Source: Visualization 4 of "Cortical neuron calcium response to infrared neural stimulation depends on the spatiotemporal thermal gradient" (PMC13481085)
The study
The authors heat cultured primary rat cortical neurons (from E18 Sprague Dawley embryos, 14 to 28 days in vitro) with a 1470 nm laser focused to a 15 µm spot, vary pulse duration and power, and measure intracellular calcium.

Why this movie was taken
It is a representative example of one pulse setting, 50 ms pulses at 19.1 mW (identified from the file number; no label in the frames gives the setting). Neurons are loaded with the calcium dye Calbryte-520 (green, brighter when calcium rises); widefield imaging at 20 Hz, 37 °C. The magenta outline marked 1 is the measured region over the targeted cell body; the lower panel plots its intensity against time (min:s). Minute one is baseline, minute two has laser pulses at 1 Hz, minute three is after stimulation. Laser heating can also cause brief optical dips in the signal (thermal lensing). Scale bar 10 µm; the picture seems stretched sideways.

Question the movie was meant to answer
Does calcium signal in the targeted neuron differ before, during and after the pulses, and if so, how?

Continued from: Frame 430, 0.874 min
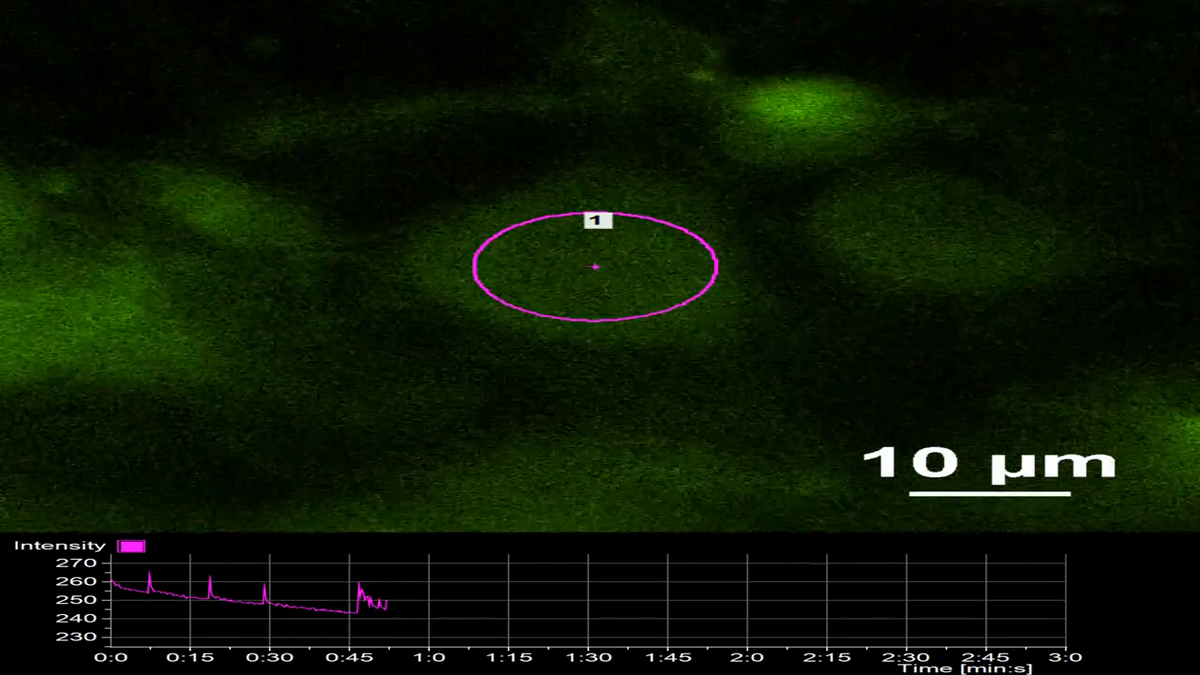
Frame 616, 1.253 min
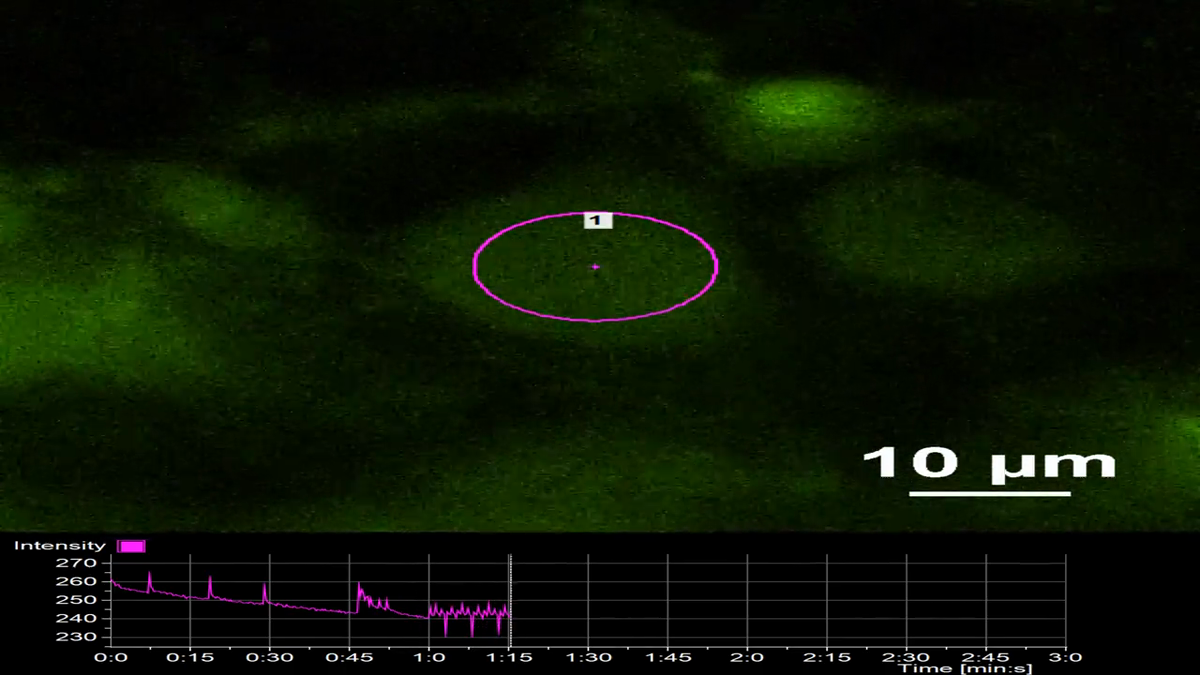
The targeted neuron has switched from sparse bursts to small, frequent calcium-like rises as the laser minute begins. It first cleared its cluster, the Calbryte-520 signal gliding smoothly to about 240 over some 7 s. From 1:00 it jumps repeatedly to about 245 to 248, roughly once a second, and each rise fades within about 0.4 s. The large neighbouring soma shows almost no such rhythm, so these rises, unlike the earlier bursts, are not a shared network event.

Each pulse probably depolarises the heated membrane enough to admit calcium through voltage-gated channels, though heat-sensitive channels or store release could contribute. The rises, about 2 to 3%, are smaller than most bursts, suggesting fewer spikes or subthreshold entry. They also last longer than the heat should: in other work with a nearby laser wavelength, a small heated volume cooled with a time constant near 50 ms [PMC9393153].

Brief drops to about 230, roughly 5 s apart, dim the neighbours too and are too fast for calcium clearance; thermal lensing, caught only when a plotted frame meets a pulse, fits. The downward slide has paused in the target, but also in the large neighbour, so incomplete clearance in the target is not its sole cause. No network burst has yet occurred in 15 s, too short to claim suppression.

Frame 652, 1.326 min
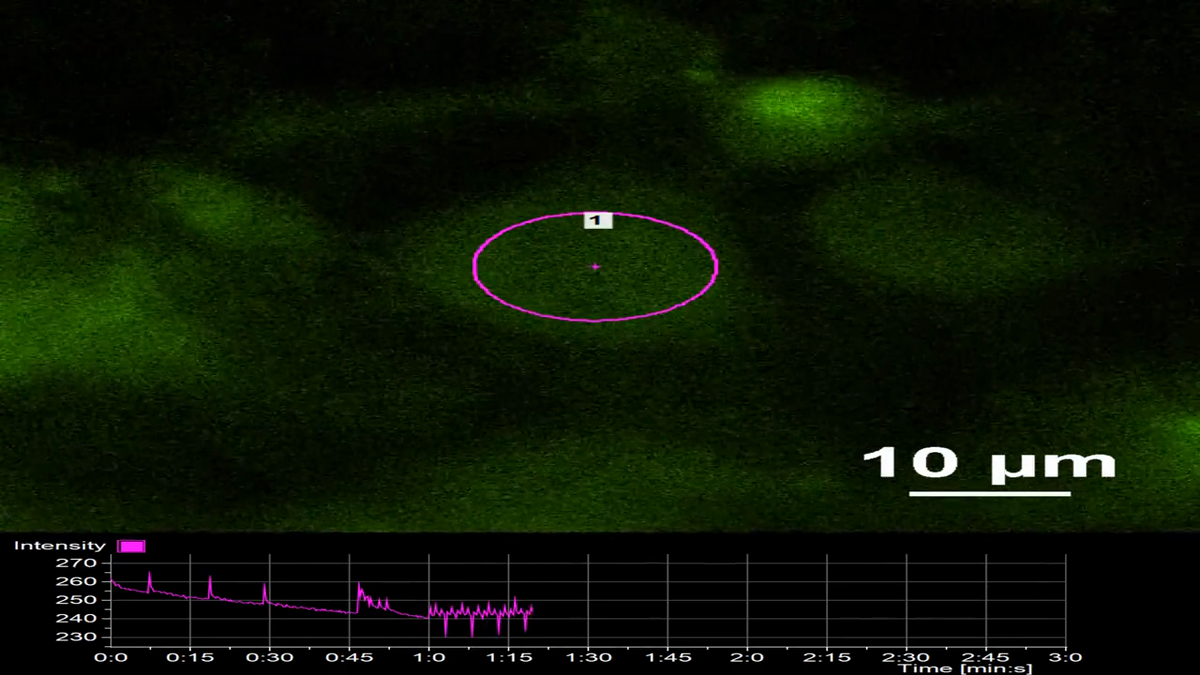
The targeted neuron keeps responding about once a second, and near 1:16 its trace reaches a taller rise than at any earlier pulse. Its Calbryte-520 signal reaches about 251 to 252, roughly 4% above the level between pulses and close to the size of the early spontaneous bursts, then falls most of the way back within about 0.4 s. The large neighbouring soma and the blurred cell below stay level, so a coincident network burst is unlikely. One pulse may have carried the membrane past threshold for several spikes, or the trace may have sampled this response closer to its brief peak. The smaller rises then resume.

Another drop, to about 233 near 1:18, keeps the 5 s spacing. That regularity supports an optical effect of heating sampled intermittently by the camera or plot, rather than calcium loss. Between pulses the signal stays near 242 to 243 without sinking, and the large neighbour holds level as well. Slightly raised calcium in many cells, or stray light or heating optics across the field, could offset bleaching; a load confined to the target would not explain it.

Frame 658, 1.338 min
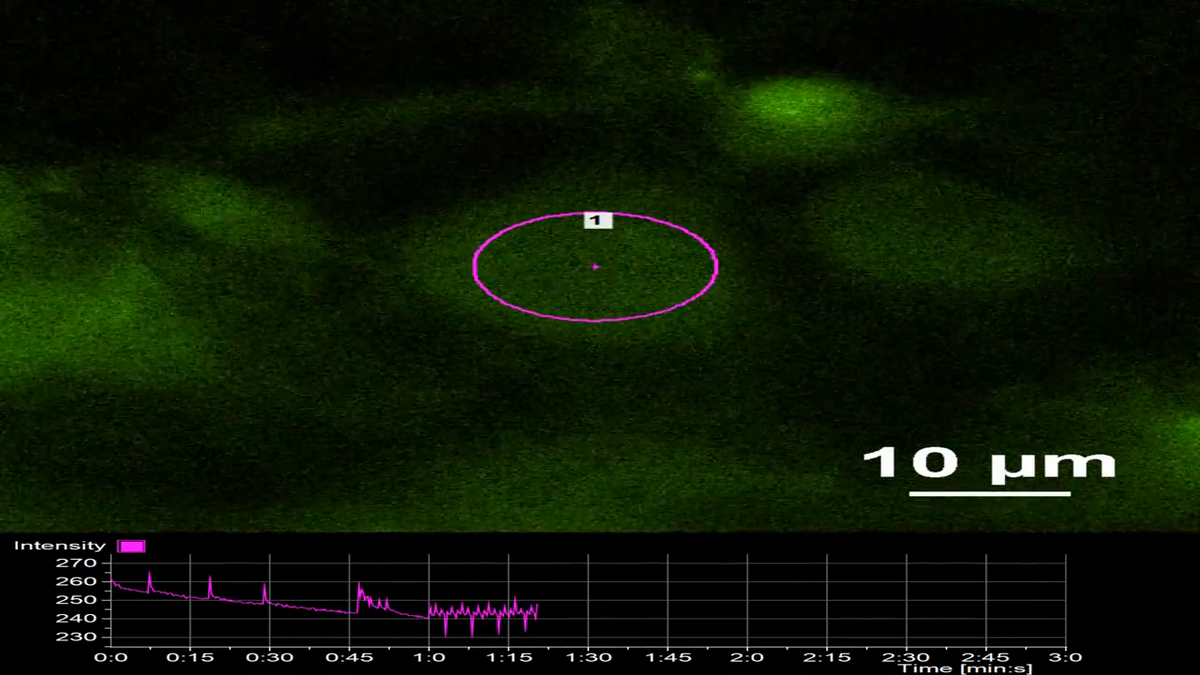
The targeted neuron has joined a network burst near 1:20, the first since the pulses began. The soma flashes almost as strongly as when the cluster opened at 0:47, and the large neighbouring soma, the blurred cell below, the thick processes meeting the target and the dim gaps all brighten at the same moment. That is the pattern of the spontaneous bursts, whereas the pulse responses so far have left the large neighbour almost unchanged. Spikes carried by synapses therefore explain it better than heat spreading to other cells.

The trace understates the event, dipping to about 240 and then reaching only about 248, because its sparse points seem to have missed the brief peak. The small dip fits the optical effect of a pulse. The somata have lost much of the extra light within about 0.4 s, as buffers and pumps take up the calcium, but have not fully returned.

This pulse may have ignited a network already close to threshold, or a burst may simply have come due about 28 s after the last cluster; one event cannot decide. Either way, the network is not silenced by this heating.

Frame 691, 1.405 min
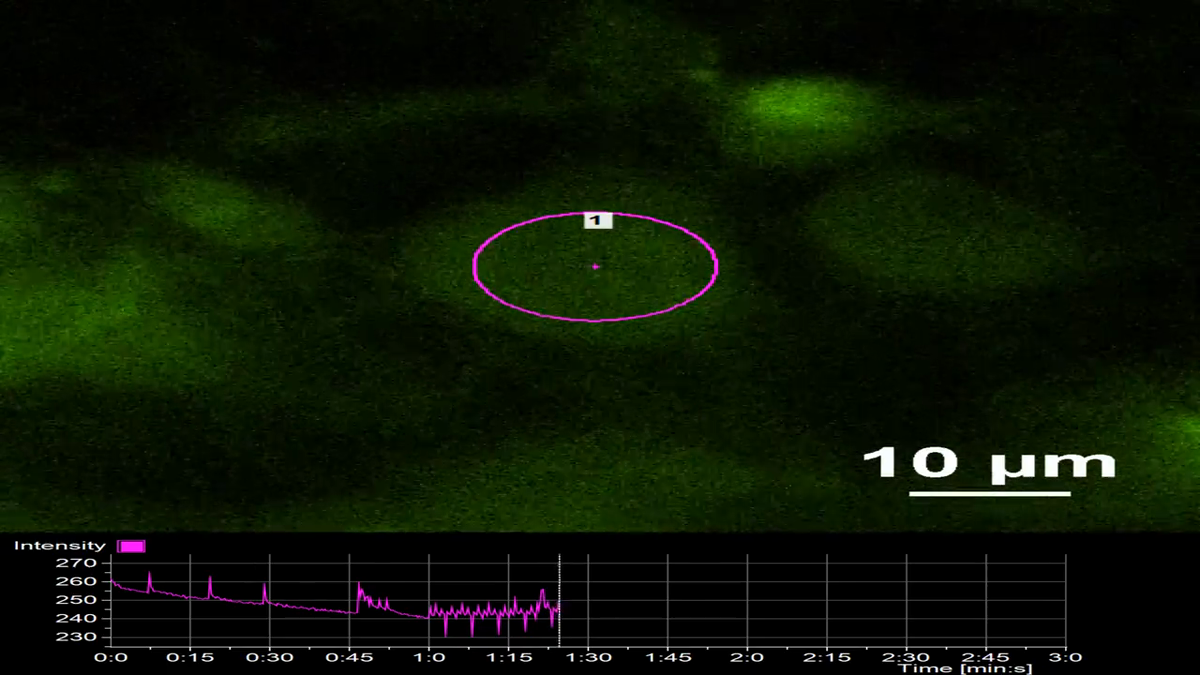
The targeted neuron has extended the 1:20 burst with a second volley while the pulses continue. Its Calbryte-520 signal climbs to about 256 near 1:21 and stays raised for over a second, returning to the mid-240s by about 1:24. The large neighbouring soma and the blurred cell below brighten again with it and then fade over roughly a second, so this is a shared, reverberating burst much like a short form of the 0:47 cluster. Spikes probably opened voltage-gated channels in many cells, and pumps and buffers then cleared the load.

Within the target, small pulse-timed rises continue on the falling slope, without matching changes in the large neighbour. The cell therefore seems to carry two kinds of calcium signal at once: a local response to each pulse and the network's bursts.

A pulse may have ignited recurrent excitation, or the burst may have been spontaneous after a pause of about 28 s. One event cannot separate these. It does weaken the idea of suppression at this setting, although bursts could still be rarer than before. A drop to about 236 near 1:23 keeps the 5 s spacing, again pointing to optics rather than calcium loss.

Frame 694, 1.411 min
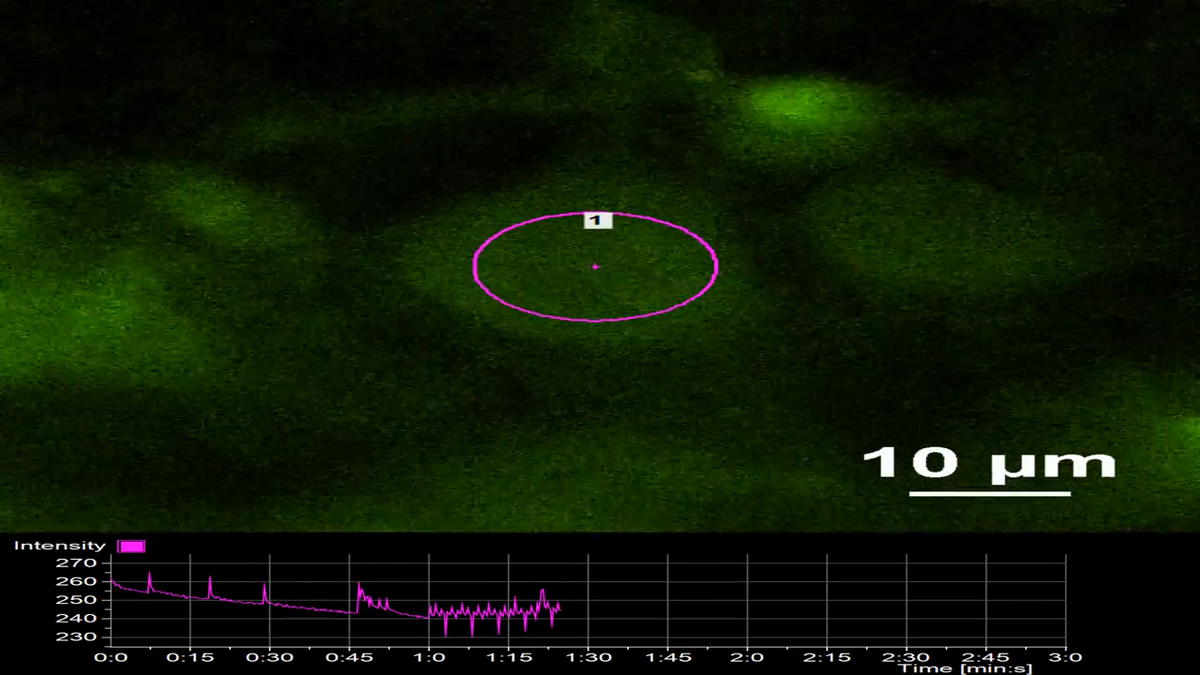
The targeted neuron has joined another network burst near 1:24 to 1:25, only about 4 s after the last, so that burst did not exhaust the synapses. The soma flashes, and the large neighbouring soma, the blurred cell below and the dim gaps flash with it, the neighbour proportionally more than the target. Ordinary pulse responses stay largely within the target, so this wider pattern points to synaptically shared spiking.

The trace shows only a pulse-sized step, from about 246 to 249 and back to about 245, so its sparse points have probably caught a pulse response and missed the burst's brief peak. The event looks smaller than the one at 1:20, as expected if vesicles were only partly refilled. Heat spread is a poor explanation, since earlier pulses warmed the same surroundings without making the neighbour flash.

Whether a pulse set it off is open: with pulses every second, some burst will always fall close to one.

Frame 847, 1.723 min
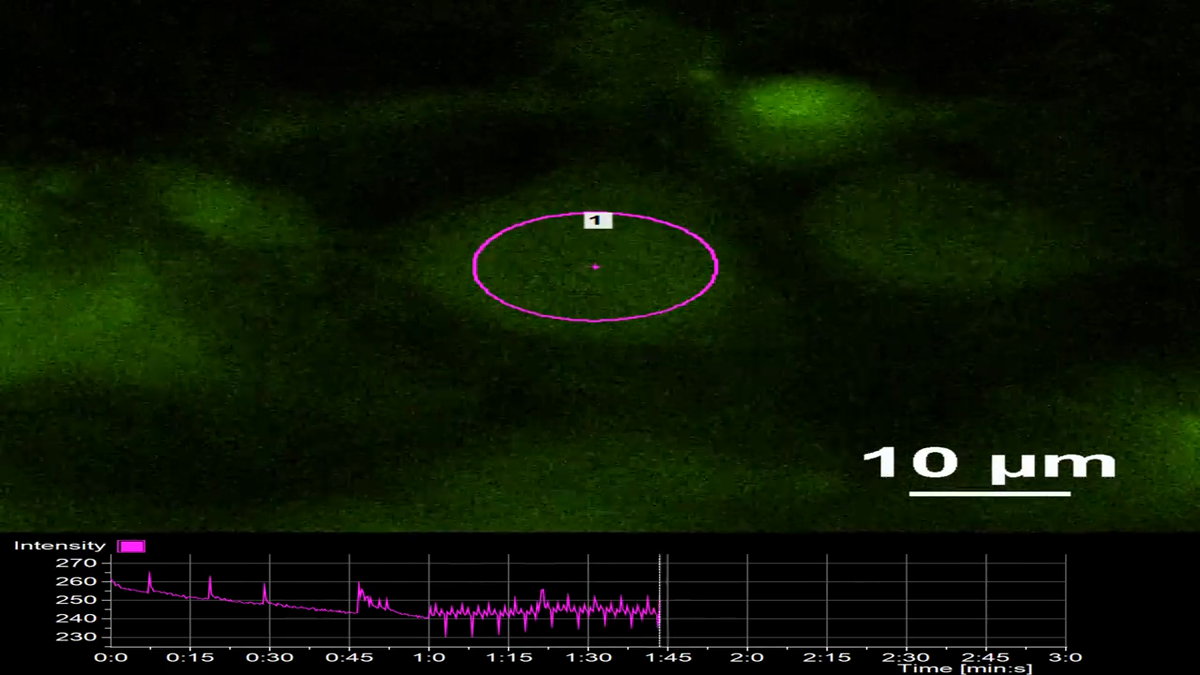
The targeted neuron keeps giving small calcium-like rises about once a second through some 40 pulses, so neither its calcium entry nor its clearance visibly fails. The rises are strongest in the middle of the soma, weaker toward its rim, and almost absent from the large neighbouring soma, so they are local to the heated spot. A small cell in the cluster on the far side brightens weakly in step; it may be warmed, synaptically driven or slightly refocused, so optics cannot be excluded from the target's rises either.

Taller rises to about 252 recur near 1:26, 1:31, 1:36 and 1:41, and the one near 1:16 fits the same 5 s series. The drops share this period and have become shallower, from about 230 to 236. A slow drift between pulse and camera timing could produce both, by sampling different phases of each response, though a growing calcium response could add to the peaks. Near 1:31 the large neighbour also brightens a little, so that rise probably includes a weak network burst; around 1:26, 1:36 and 1:41 it does not.

Between pulses the signal sits near 243 to 245. The neighbour's decline is slowed as well, so this held-up level is not specific to the target.

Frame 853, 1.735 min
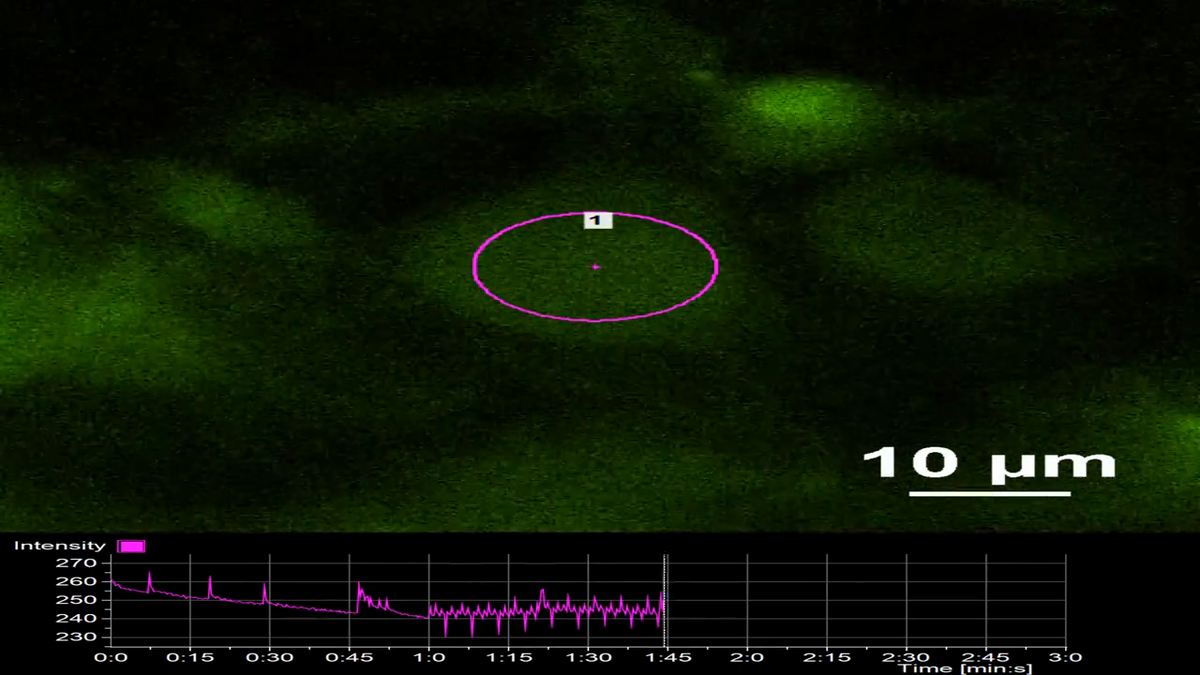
The targeted neuron has joined another network burst, about 22 s after the broad one at 1:21 and with pulses still arriving. Its Calbryte-520 signal climbs from about 236, the latest brief drop, to about 253 or 254 near 1:44. Only the part above the usual 243 to 245, roughly 4%, should be read as possible calcium entry; the rest is recovery from the optical drop.

The large neighbouring soma, the blurred cell below and the thick processes meeting the target flash at the same moment, the neighbour about as strongly as at 1:20, and largely fade within about 0.4 s. Pulse responses do not spread this way, so spikes shared through synapses are the best explanation. The peak also comes about 3 s after the last of the recurring 252 rises and so does not fit their 5 s series.

With the bursts at 1:20 and 1:24 to 1:25, the network is bursting at something like its baseline rate despite the pulses, which argues against suppression. A pulse may have triggered this one, or it may be spontaneous.

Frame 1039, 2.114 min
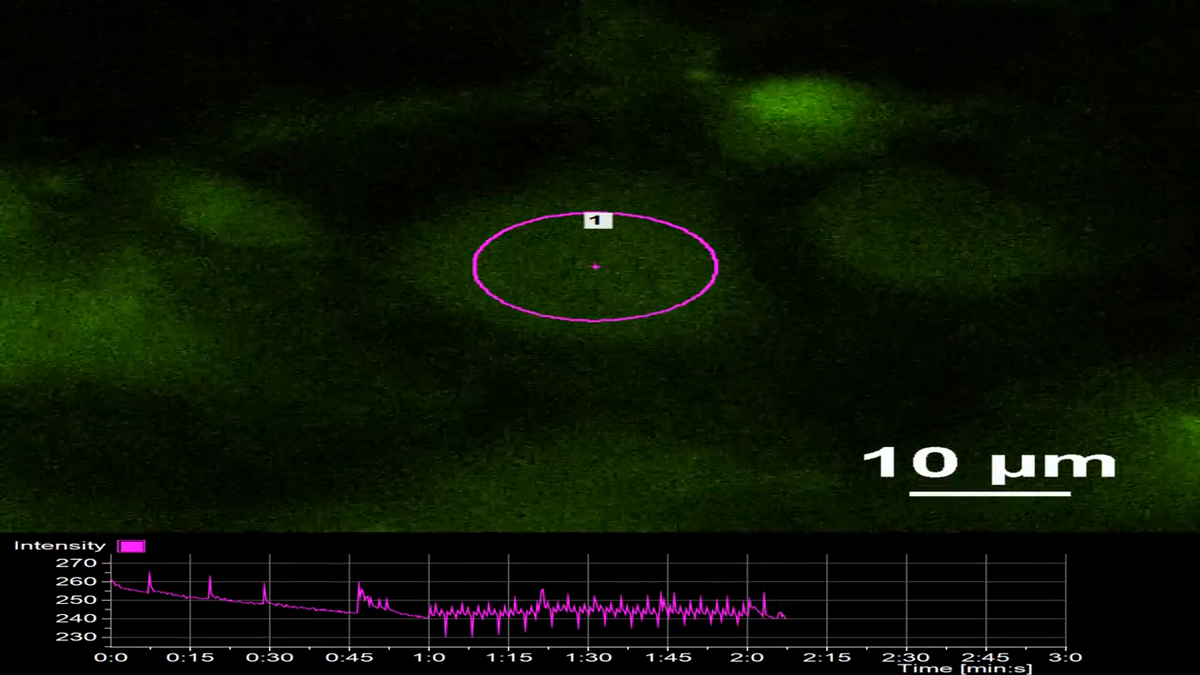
The targeted neuron stops its once-a-second rises as the laser minute ends, so these depended on the pulses rather than on an intrinsic rhythm. The optical drops end too, as expected for a heating effect. The taller rise near 1:46 was not shared by the large neighbouring soma, so it belongs with the pulse series, unlike the burst at 1:44.

As the train ends at 2:00, the neuron joins a network burst. Its Calbryte-520 signal reaches about 251 and eases to 242 over roughly two seconds, while the large neighbouring soma and the blurred cell below brighten and fade in step. This slow fall is therefore mainly the clearance of a shared, prolonged burst, not of a standing load left by the pulses. The last pulse may have set it off, but it could be spontaneous.

Further bursts follow without laser, near 2:03 (to about 254, some 5%) and, smaller, near 2:06 (to about 244); the large neighbour joins both. Excitability in the target and its network clearly survived about 60 pulses. Between events the signal has come down to about 240, where it stood before stimulation.

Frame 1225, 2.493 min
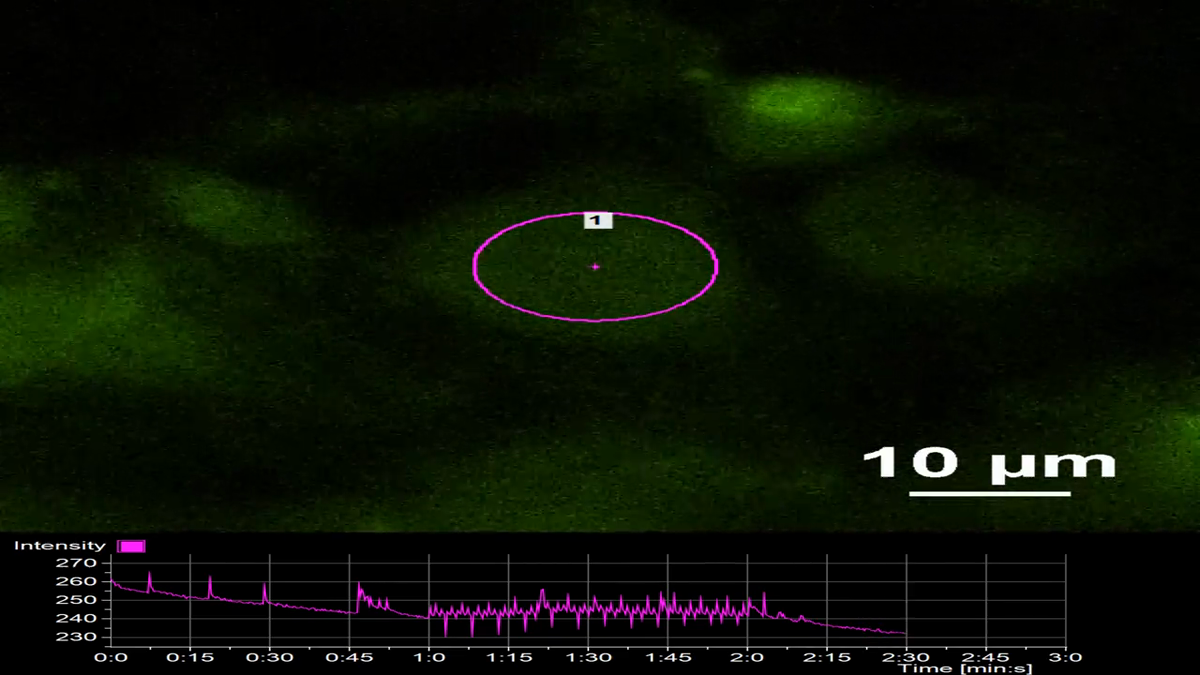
The targeted neuron has fallen silent and returned to a smooth decline, much like its quiet stretches before stimulation. First comes one more small rise near 2:10, to about 242, which the large neighbouring soma and the blurred cell below share, so it was probably a weak network burst. The Calbryte-520 signal then slides from about 240 to 232 by 2:30, steeply at first and then by about 0.3 per second, the same slope as late in the baseline.

The early part of the fall probably includes pumps and exchangers clearing the last burst-related calcium, and continued bleaching can explain the rest. The neighbours, outside the heated spot, likewise resume their decline after holding level during the pulses. Whatever offset bleaching then was therefore not confined to the target: raised calcium across the active network, stray light from its neurites or a field-wide optical offset could all contribute. A genuine drop below resting calcium cannot be excluded.

No full-sized burst has followed 2:03. This gap of about 27 s exceeds the longest baseline gap, 17 to 18 s, but the whole network is quiet, so the pause is not specific to the heated cell, and irregular bursting makes it weak evidence for reduced activity.

